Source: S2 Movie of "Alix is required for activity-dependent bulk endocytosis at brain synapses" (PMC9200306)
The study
The authors use cultured neurons, brain slices and mice to test what the adaptor protein Alix and its binding partners, including endophilin-A, do in membrane retrieval at synapses during intense activity.

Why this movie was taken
It follows one Alix partner live. Hippocampal neurons, 15–17 days in vitro, co-express endophilin-A2-mCherry (left) and synaptophysin-pHluorin, Syp-pH (right), a presynaptic vesicle reporter that becomes fluorescent on exocytosis and dims after retrieval and re-acidification. No Alix knockout is mentioned for this movie; whether the cells are rat or mouse is not stated. Spinning disk confocal, 37°C. The clock (min:s) runs from 00:00 to 12:00; 37 frames, so about 20 s apart. Basal medium until 2:00; bicuculline plus 4-aminopyridine (Bic/4AP, which increases bursts of action potentials) from about 2:20 to 7:00; then, by the methods, a 5 min wash in basal medium. Scale bar 5 µm. Colours look like an intensity scale, and white arrowheads mark the same sites in both panels; the caption explains neither.

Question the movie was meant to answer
Does the endophilin signal change in level or distribution during stimulation and washing, and how does it relate to the Syp-pH signal?

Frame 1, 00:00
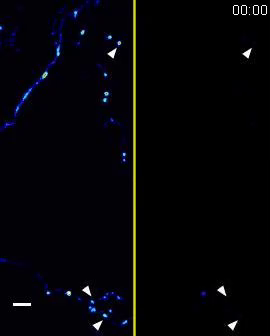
These are axons of cultured hippocampal neurons, which carry small swellings, the presynaptic boutons, packed with synaptic vesicles. When action potentials let calcium in, vesicles fuse with the plasma membrane, and the bouton must then retrieve that membrane and its proteins. Endophilin-A senses and bends membrane through its BAR domain, and through its SH3 domain it recruits dynamin and synaptojanin, which help pinch off and uncoat endocytic vesicles; it also binds Alix. In other work, endophilin sits on the vesicle pool at rest and can disperse during stimulation, so its level in boutons may rise, fall or stay the same once Bic/4AP drives bursts.

At rest, endophilin-A2-mCherry is already concentrated in discrete puncta strung along thin processes, probably boutons, with weaker signal between them; one process carries it more continuously. Endophilin therefore does not need the stimulus to gather there. Syp-pH is almost dark, including at the three marked sites, as expected if most of the reporter is quenched inside acidic vesicles and exocytosis and retrieval are balanced. One endophilin-rich punctum on the lower axon shows faint Syp-pH, perhaps a small surface pool or some spontaneous release. Darkness alone cannot show that every punctum contains the reporter; stimulation will test that.

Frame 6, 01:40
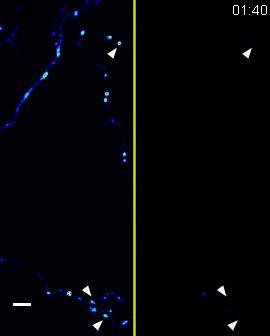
The boutons hold a resting steady state through this basal period. Endophilin-A2-mCherry stays in the same puncta, including the three marked ones, with no gain, loss or spread along the axon beyond small frame-to-frame flicker. Stable puncta need not mean stationary molecules: endophilin probably exchanges between the vesicle pool and the cytosol, and equal arrival and departure would look just like this.

Syp-pH also stays nearly dark, so any spontaneous or occasional spike-driven fusion is too sparse, or too well matched by retrieval and re-acidification, for the reporter to build up. The faint Syp-pH at the endophilin-rich bouton on the lower axon is present in every frame but fades by roughly a third on the display scale. That fits a small standing surface pool that is slowly retrieved or bleached better than a single release event, although a low level of release that is falling off would look similar.

With no obvious bleaching or drift in endophilin, a clear change after Bic/4AP would be hard to blame on baseline instability.

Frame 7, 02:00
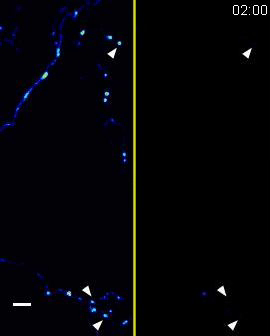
The boutons reach the end of the basal period still at rest. Endophilin-A2-mCherry keeps its place in the same puncta, including the three marked ones, and the small brightness differences, such as those along the continuously labelled process, are no larger than earlier flicker. Syp-pH remains almost dark except for the same faint signal at the endophilin-rich bouton on the lower axon, so vesicle fusion has not begun to outpace retrieval and re-acidification.

This is the last view before Bic/4AP, and it sets the reference for both proteins. Bicuculline should block GABA-A receptors and so lift inhibition, while 4AP should block potassium channels, broadening action potentials and increasing calcium entry at each bouton. If the marked sites are release-competent and carry the reporter, Syp-pH should rise there first; whether endophilin then gathers, disperses or stays put is still open.

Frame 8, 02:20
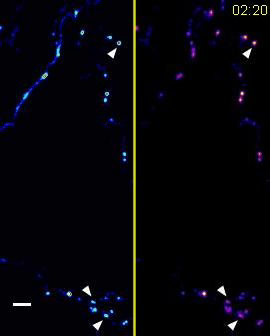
Bic/4AP has set off exocytosis at nearly every bouton in view, faster than retrieval and re-acidification can offset it. Within one 20 s interval Syp-pH goes from almost dark to bright at most endophilin-rich puncta, including all three marked sites, which confirms these are release-competent boutons carrying the reporter. My expectation that the marked sites would lead was wrong: at this sampling the boutons light up together, as network-wide bursts would produce. The bouton that was faint at rest is among the brightest, whereas endophilin-rich swellings on the continuous process gain less Syp-pH, so endophilin level predicts net release only loosely.

Endophilin-A2-mCherry does not disperse; it steps up in the same interval. About four in five puncta brighten, typically to 10–15% above rest on the display scale and by up to half at small boutons in the lower cluster, a shared rise that no basal interval showed. The middle pair hardly changes, while the most distal pair clearly gains. This fits rapid recruitment to newly added membrane. A small focus change as the medium is exchanged, or reporter light leaking into the endophilin channel, could contribute, although the gains are not largest where Syp-pH is brightest. The rings at the brightest puncta probably reflect the top of the intensity scale, not hollow boutons.

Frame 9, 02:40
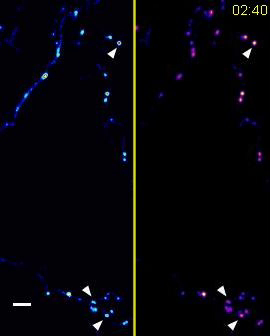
The boutons have moved from the burst of net exocytosis to a near plateau: Syp-pH stays high at the same sites and the population level hardly changes after jumping within the previous 20 s. Individual boutons differ. The lowest marked bouton becomes more compact and bright, the upper marked bouton of the lower cluster is still rising, and several others slip slightly from their peak. A plateau does not mean release has stopped. Bursts probably continue, with retrieval and re-acidification now nearly keeping pace; a depleted releasable pool, or reporter stranded on the surface, would look similar. Syp-pH remains largely confined to boutons, with no obvious spread into the axon between them.

Endophilin-A2-mCherry also stays at the boutons and keeps most of the gain made at 02:20, about a tenth above rest for the typical punctum. That persistence makes recruitment more credible than one frame of flicker. The lowest marked bouton now shows the ring of a signal near the top of the scale, and its upper marked neighbour gains a little more. The continuous process looks fainter around its third swelling, possibly because endophilin moves from the axon into boutons, but this is one interval.

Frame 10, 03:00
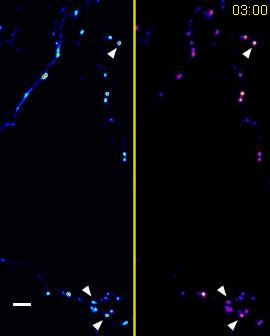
The boutons stay on the Syp-pH plateau, with the signal almost unchanged at most sites and still confined to them. After 40 s of Bic/4AP, exocytosis and retrieval therefore remain roughly balanced, or the exocytosed reporter is waiting at the surface. This movie cannot separate the two until the stimulus is removed. The upper marked bouton of the lower cluster is an exception, still adding exposed reporter slowly.

Endophilin-A2-mCherry holds its raised level at most boutons. The gain is clearest in the lower cluster, including both marked boutons, and at the most distal pair. The lowest marked bouton is near the top of the intensity scale, while the middle pair stays close to its resting level. That fits recruitment to membrane awaiting retrieval, perhaps through dynamin, synaptojanin or Alix.

The continuous process does not recover its signal between swellings; the stretch above its third swelling thins further. Endophilin could be leaving the axon shaft for nearby boutons, although that swelling weakens too and a local focus change would look alike. Endophilin has still not dispersed in step with release.

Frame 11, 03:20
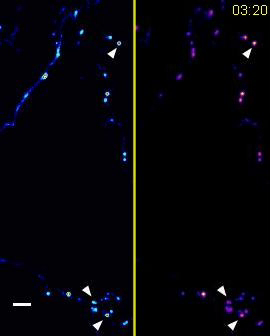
The boutons keep most of their exocytosed reporter, but Syp-pH now slips at nearly all sites instead of holding flat, by about a tenth on the display scale. The dimming shows at the top marked bouton, at swellings on the continuous process and at the lower bouton of the pair farthest down that axon. The shared direction suggests that retrieval and re-acidification are starting to edge ahead of exocytosis. Falling release, from a pause between bursts or a partly depleted vesicle pool, would look the same, as would some bleaching of surface reporter. One interval cannot establish a trend.

Endophilin-A2-mCherry does not follow this dip. The marked boutons and most swellings keep their signal, which makes a general focus loss less likely, and the lowest marked bouton stays at the top of the intensity scale, which may hide further increases there. About a minute into Bic/4AP, most boutons still hold more endophilin than at rest, so recruitment does not rise and fall with each small change in exposed reporter.

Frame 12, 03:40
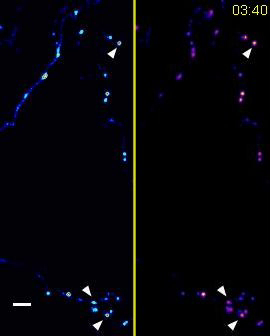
The boutons hold their exocytosed reporter in near balance. Syp-pH stays at about its previous level at the marked sites, the paired boutons and the swellings on the continuous process, so the slight dip at 03:20 has not continued. That weakens my suggestion that retrieval was starting to overtake release, and steady bleaching too. Small differences in burst timing between exposures would explain such wobble, though the movie does not show the spikes themselves.

Endophilin-A2-mCherry also remains at the boutons, and most keep the gain they made at 02:20. The upper marked bouton of the lower cluster continues to climb, now about 40% above rest on the display scale. Along the continuous process, the signal between swellings breaks into finer beads and stays weak around the third swelling. Small packets of endophilin may be moving in the axon, but none can be followed into a bouton. About 80 s after Bic/4AP responses first appeared, sustained release has not emptied boutons of endophilin; most hold modestly more than before the stimulus.

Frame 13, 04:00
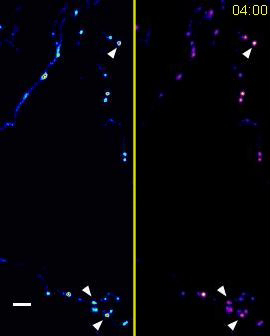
The boutons continue in the same driven steady state: Syp-pH recovers slightly at most sites, so the dip at 03:20 now looks like fluctuation around a plateau, about 100 s after the response first appeared. The level still cannot tell us whether vesicles are cycling briskly, with retrieval matching release, or whether exocytosed reporter is simply waiting at the surface.

Endophilin-A2-mCherry also holds its place and its raised level. The lowest marked bouton keeps its gain and is not alone: the upper marked bouton, the bouton below it and the small bouton beside the lowest one are all above rest, as is the top marked bouton. The middle pair shows little change. Not every site gains. The upper bouton beside the continuous process, well outside the lower cluster, loses some endophilin and shrinks. Along the continuous process, the fine beads seen at 03:40 have partly blurred back into smoother signal without any displaced packet to follow, which weakens my idea of moving endophilin packets. Exchange between vesicle pool, cytosol and endocytic membrane therefore seems to settle at a higher bouton level during drive, at least locally.

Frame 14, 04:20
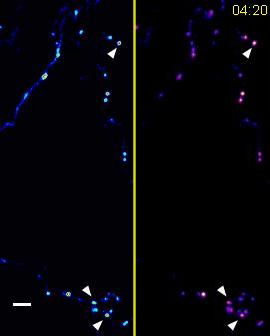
The boutons stay in the same driven steady state two minutes after Syp-pH first rose. Syp-pH changes little at most sites, and it has still not spread visibly into the axon between them; the upper marked bouton of the lower cluster is still rising slowly. Vesicle proteins added by exocytosis are therefore probably kept within or close to each bouton, whether they are being recycled or waiting at the surface. In other hippocampal neurons, newly exocytosed synaptophysin is likewise confined within the bouton (PMC4598626).

Endophilin-A2-mCherry also remains at the boutons. The lowest marked bouton stays at the top of the intensity scale, and its upper marked neighbour is becoming brighter and more compact as its own Syp-pH climbs, a hint that recruitment and exposed membrane go together there. Along the continuous process, the third swelling and the axon around it are weaker than at rest. Two minutes of sustained drive has not drained endophilin from most boutons; the modest gain that appeared at 02:20 persists in most of them. The wash will be the next informative test.

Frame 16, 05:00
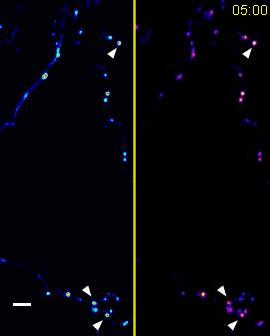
The boutons remain in the same driven steady state, now 2 min 40 s after Syp-pH first rose. Syp-pH barely changes at the marked sites and paired boutons; the brightest bouton on the lower axon perhaps dims slightly, too little to show that retrieval is gaining. A population this steady argues against a large, progressive build-up of surface reporter, but balanced cycling and a fixed stranded pool remain indistinguishable.

Endophilin-A2-mCherry stays concentrated at the boutons, but they are diverging. The upper marked bouton of the lower cluster reaches a high plateau, about half above its resting display signal, after climbing since 02:20. The upper bouton of the most distal pair has returned close to rest, while its lower partner keeps its gain. The upper bouton beside the continuous process weakens further, now about a fifth below rest, and shifts toward the process; a bouton moving out of the focal plane would do this, as would local loss of endophilin. Most other boutons stay modestly above rest, so recruitment to membrane awaiting retrieval remains the likelier reading, and sustained release has not dispersed endophilin.

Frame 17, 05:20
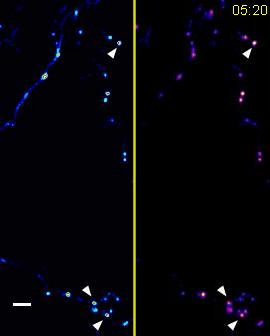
The boutons remain in the same driven steady state, three minutes after Syp-pH first rose. Syp-pH is essentially unchanged at the marked sites and paired boutons, and the brightest bouton on the lower axon no longer looks dimmer, so the slight fall at 05:00 was probably fluctuation rather than retrieval gaining on exocytosis. The upper bouton beside the continuous process is an exception: its Syp-pH drops, and its endophilin stays about a fifth below rest.

Elsewhere endophilin-A2-mCherry keeps its raised level at the boutons. The two marked boutons of the lower cluster are near the top of the intensity scale, and most of their unmarked neighbours also remain above rest, so the gain is not confined to the marked sites. Along the continuous process, the weak signal between swellings turns beaded again, as at 03:40, while its third swelling stays below rest. Beading that comes and goes fits fluctuation in the axonal pool or in focus better than visible packets entering boutons, although a net shift of diffuse endophilin from axon to boutons remains possible.

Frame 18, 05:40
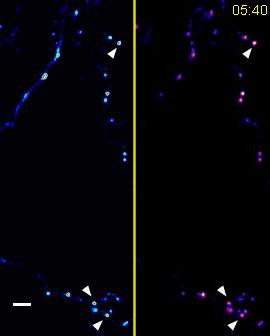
The boutons remain in the same driven steady state, 3 min 20 s after Syp-pH first rose. Syp-pH is essentially unchanged at the marked sites, the paired boutons and the swellings of the continuous process, so release and retrieval still balance, or exocytosed reporter is still waiting at the surface.

Most boutons also keep their modest endophilin gain. The lowest marked bouton weakens slightly but stays near the top of the scale, and the upper swelling on the continuous process looks slightly stronger. The clear change is at the upper bouton beside that process, where endophilin-A2-mCherry drops to about two-thirds of its resting signal while Syp-pH has not yet fallen further. Endophilin could be leaving this bouton, or the bouton could be sliding out of the focal plane; its spot has shifted toward the process, which favours movement. Between the swellings, the beaded signal smooths out again, as it did after 03:40, with no packet arriving at a neighbouring bouton. Outside this one site, continued release still brings no dispersal.

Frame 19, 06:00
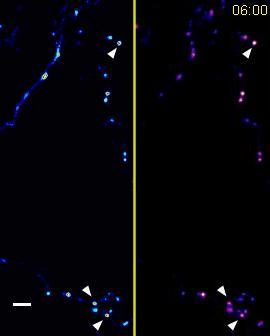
Most boutons stay in the same driven steady state, 3 min 40 s after Syp-pH first rose, but the upper bouton beside the continuous process now loses its response. Its Syp-pH falls by about a third in this interval, after endophilin-A2-mCherry had already weakened, and its endophilin is little more than half of rest. Loss of both markers, with the spot displaced toward the process, fits a bouton moving out of focus better than retrieval at that site; dispersal of its vesicle pool is the other possibility. Neighbouring boutons stay sharp, so the change is local.

Elsewhere Syp-pH holds at the marked sites and paired boutons and at most dims marginally at weak sites. Endophilin keeps its raised level in most boutons. The upper swelling on the continuous process loses the slight gain it showed at 05:40, and a small swelling farther along becomes more distinct, but similar beading has already come and gone. With about a minute of Bic/4AP left, the typical bouton still holds about a tenth more endophilin signal than at rest, alongside a large, sustained Syp-pH response.

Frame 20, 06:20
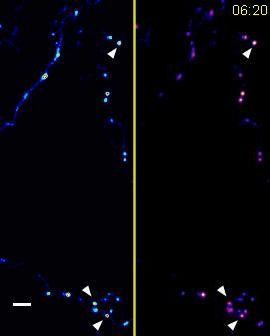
Most boutons stay in the same driven steady state, four minutes after Syp-pH first rose. Syp-pH holds at the marked sites and the paired boutons. It dims a little at the two boutons farthest down that axon, which also dipped at 03:20 without a lasting decline, so this does not show retrieval overtaking release. The upper bouton beside the continuous process is different: its Syp-pH falls again to under a third of its plateau, and its endophilin to about 40% of rest. Both markers have now faded there while neighbours stay sharp, which still fits a bouton leaving the focal plane better than a synapse-specific loss of endophilin.

Elsewhere endophilin-A2-mCherry remains at the boutons. All three marked boutons stay above rest, and the leftmost bouton on the lower axon brightens slightly. The small swelling on the continuous process that stood out at 06:00 becomes less distinct, so endophilin was probably not accumulating there. Endophilin probably continues to exchange, but around a level that is raised in most boutons, not reset to rest.

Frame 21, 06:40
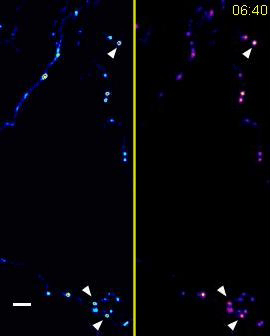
Most boutons stay in the same driven steady state, 4 min 20 s after Syp-pH first rose. Syp-pH is essentially unchanged at the marked sites, the paired boutons and the two boutons farthest down that axon, so their slight dip at 06:20 did not become a decline. The upper bouton beside the continuous process stays faint in both markers without fading further.

Endophilin-A2-mCherry shows only small, mixed changes this interval and stays above rest at most boutons. The top marked bouton and both marked boutons of the lower cluster remain near the top of the intensity scale, and the leftmost bouton on the lower axon keeps its slight gain. The middle pair stays close to its resting level, though its upper bouton is already bright enough for the scale to hide a rise. A lasting gain after more than four minutes of drive fits endophilin held on membrane awaiting retrieval, or on vesicles being re-formed; a slow focus shift could add to it. Near the end of Bic/4AP, endophilin shows no sign of dispersal outside the one faded bouton.

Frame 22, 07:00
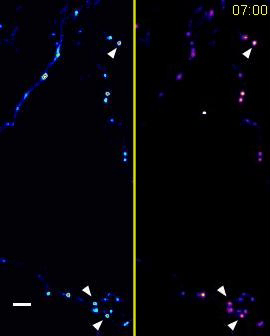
The boutons reach the end of Bic/4AP still in the driven steady state, 4 min 40 s after Syp-pH first rose. Syp-pH holds at the marked and paired boutons and dims only slightly at the upper swelling of the continuous process, so retrieval is not yet overtaking release. The compact Syp-pH spot that appears away from any axon has no endophilin partner and is probably debris, not exocytosis.

Endophilin-A2-mCherry keeps its distribution. The marked boutons hold their signal, the leftmost bouton on the lower axon stays bright, and most boutons remain modestly above rest, while the upper bouton beside the continuous process stays faint in both markers. Sustained drive has therefore produced a widespread but uneven gain and no general dispersal, with some boutons near the scale's top, where further gains could be hidden.

The wash now tests the plateau. A fall in Syp-pH would show that exocytosed reporter can still be retrieved and re-acidified; a persistent signal would suggest stranded membrane, or bursts continuing until the drugs clear. It also tests endophilin: if exposed membrane is what holds the extra protein, the gain should fade with it.

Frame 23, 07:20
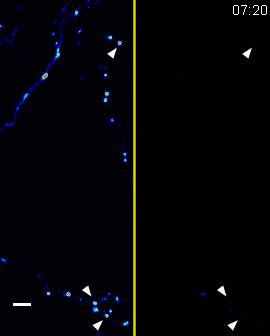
With Bic/4AP washing out, the boutons lose nearly all their Syp-pH signal within one 20 s interval, so exposed reporter has probably been retrieved and re-acidified once release fell. All three marked sites and the paired boutons go almost dark, leaving a faint signal at the lower-axon bouton that was already faint at rest. This argues against my alternative that the plateau was mostly stranded reporter, and favours brisk vesicle cycling under the drugs. The drop is fast even for 37°C, so a medium pH change during the wash could contribute; reporter spreading thinly into the axon could also escape detection. Focus loss is unlikely, because endophilin stays sharp.

Endophilin-A2-mCherry does not follow the fall. Most boutons dip by only a few per cent, and the marked boutons of the lower cluster stay near the top of the scale. The gain made during Bic/4AP largely outlasts the exposed reporter, so light leaking from Syp-pH cannot account for it. The faded bouton beside the continuous process partly regains endophilin. Endophilin's bouton level is therefore largely uncoupled from the net amount of exposed reporter, though it may still work locally in retrieval through turnover this view cannot resolve.

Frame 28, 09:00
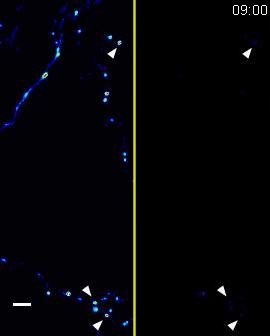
The boutons stay recovered through the first two minutes of wash: Syp-pH remains almost dark, with retrieved reporter probably held in acidic vesicles and bursts too weak to expose much of it again. Had the fall at 07:20 been mainly a brief acid shift in the medium, surface reporter should have brightened again as pH recovered. The lack of any sizeable rebound favours retrieval, though a lasting pH difference would escape this test. A trace of Syp-pH at the top marked bouton and in the lower cluster by 09:00, above its resting level but about a tenth of the plateau, could be weak resumed release or a little unretrieved reporter.

Endophilin-A2-mCherry recovers its slight 07:20 dip at most boutons by 07:40 and then stays about a tenth above rest. The upper marked bouton of the lower cluster keeps most of its gain, and the lowest marked one remains near the top of the scale although its spot shrinks toward resting size. This weakens my idea that the gain was recruitment to surface membrane awaiting retrieval: endophilin has not left with the exposed reporter. It may instead be bound to the re-formed vesicle pool, or to internal membrane still being processed.

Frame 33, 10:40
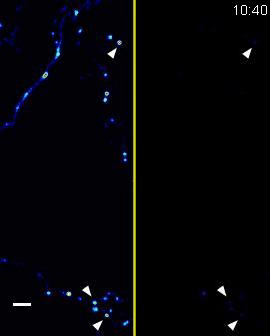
The boutons remain recovered, now 3 min 40 s into the wash, with Syp-pH still almost dark. The traces at the top marked bouton and at the marked boutons of the lower cluster stay small without building, but a faint, diffuse Syp-pH patch begins to grow among the small unmarked puncta beside them from about 10:00. Weak resumed release could produce it, although its blurred outline also fits out-of-focus reporter. Elsewhere, a small surface pool left unretrieved, or sparse spontaneous fusion offset by retrieval, fits the steady traces. The continued absence of a general rebound makes a passing pH shift in the medium less likely as the main cause of the fall at 07:20.

Endophilin-A2-mCherry stays in the same boutons, with most still modestly above rest. The lower bouton of the middle pair is slightly brighter than before the stimulus while its Syp-pH is dark, and the lowest marked bouton stays near the top of the scale. These boutons can therefore hold much endophilin without much exposed reporter, probably bound to the vesicle pool. The faded bouton beside the continuous process continues to regain endophilin slowly.

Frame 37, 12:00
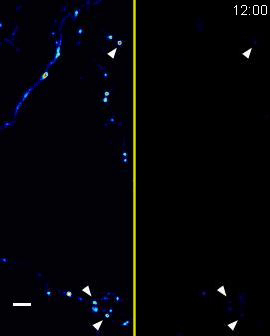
The boutons end the wash close to rest, with most reporter still probably in acidic vesicles. In the lower cluster, though, the diffuse Syp-pH haze at unmarked puncta strengthens from about 11:00 and reaches roughly a third of that site's own plateau on the display scale, and a second faint haze appears beside the upper continuous process. Weak resumed release could explain them, as could unretrieved reporter, but their blurred shape favours out-of-focus light. The marked and paired boutons stay far below their driven plateau.

Endophilin-A2-mCherry remains in the same boutons. The brightest lower-axon bouton strengthens slightly and the top marked bouton weakens slightly, while the faded bouton beside the continuous process has regained most of its endophilin signal.

Over the whole movie, Syp-pH rose sharply and reversed, while endophilin rose modestly in most boutons at stimulus onset and only partly declined afterward. Boutons therefore probably keep a resident endophilin supply and add to it during intense release, without bulk dispersal. Rapid exchange, rearrangement within a bouton, or gains hidden at the scale's top remain possible, and this movie does not test Alix's role.

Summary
Presynaptic boutons release transmitter by fusing vesicles with the plasma membrane, then retrieve that membrane. Endophilin-A bends membrane and recruits dynamin and synaptojanin for this.

From 00:00 to 02:00 the boutons rest: endophilin-A2-mCherry is already concentrated in them, and Syp-pH is nearly dark. At 02:20 Bic/4AP drives release faster than retrieval, so Syp-pH jumps at most boutons and then stays near a plateau until 07:00, probably as release and retrieval balance.

Endophilin stays at boutons and steps up at 02:20, with Syp-pH: about four in five puncta brighten, typically to 10–15% above rest on the display scale and more in the lower cluster. The rise persists through stimulation. The middle pair changes little, the third swelling of the continuous process weakens, and one upper bouton fades in both markers.

At 07:20, in the wash, Syp-pH falls nearly to baseline, consistent with retrieval and re-acidification. Endophilin dips only briefly, and most boutons stay above their starting level. A faint, diffuse Syp-pH haze returns late in the lower cluster.

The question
The movie answers partly. Endophilin's distribution stays bouton-centred, while its level rises modestly in most boutons at stimulus onset. The upper marked bouton of the lower cluster climbs from 02:20 to about half above rest by 04:40–05:20 and remains about a third above at 12:00. The top marked bouton gains about a fifth. The lowest gains early and stays near the scale's top, though its spot shrinks in the wash. The upper bouton of the most distal pair gains and then returns to rest. This fits activity-dependent recruitment, and argues against the dispersal reported for endophilin-A1 during 10 Hz trains (PMC10209458).

Onset coincides with the Syp-pH jump, but the size of the gain does not track Syp-pH and the gain outlasts its collapse. That persistence rules out reporter bleed-through as its cause. Display values are nonlinear and near saturation, and without replicates or an unstimulated control a focus contribution cannot be excluded. Alix's role is untested. In the companion Alix movie, Alix also rises at Syp-pH puncta during Bic/4AP but returns to about its starting level in the wash.

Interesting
1. Endophilin gains outlast exposed reporter by nearly five minutes, clearest at the upper marked bouton of the lower cluster. Endophilin may remain on internal membrane awaiting vesicle re-formation, or on the vesicle pool. The persistence is fairly clear; the cause is a guess. FRAP and correlative electron microscopy after the wash could test it.

2. One upper bouton beside the continuous process loses endophilin from about 04:00 and most Syp-pH at 06:00–06:20, then regains most endophilin by 12:00. Its spot shifts by roughly 0.7 µm toward the process while neighbours stay put, so leaving focus is more likely than reversible dispersal of its vesicle pool. Z-stacks with a volume marker would decide.

3. Syp-pH collapses within 20 s of washing almost everywhere. Retrieval may be fast enough to leave little stranded membrane, or the medium's pH may have changed. In the companion movie Syp-pH instead decays during stimulation, and its remnant is gone by 07:40, so the flat plateau is not universal. I am confident of the fall, moderately so of retrieval. Faster imaging, ammonium and acid pulses, and bafilomycin during stimulation would separate these, and show whether the plateau is brisk cycling.

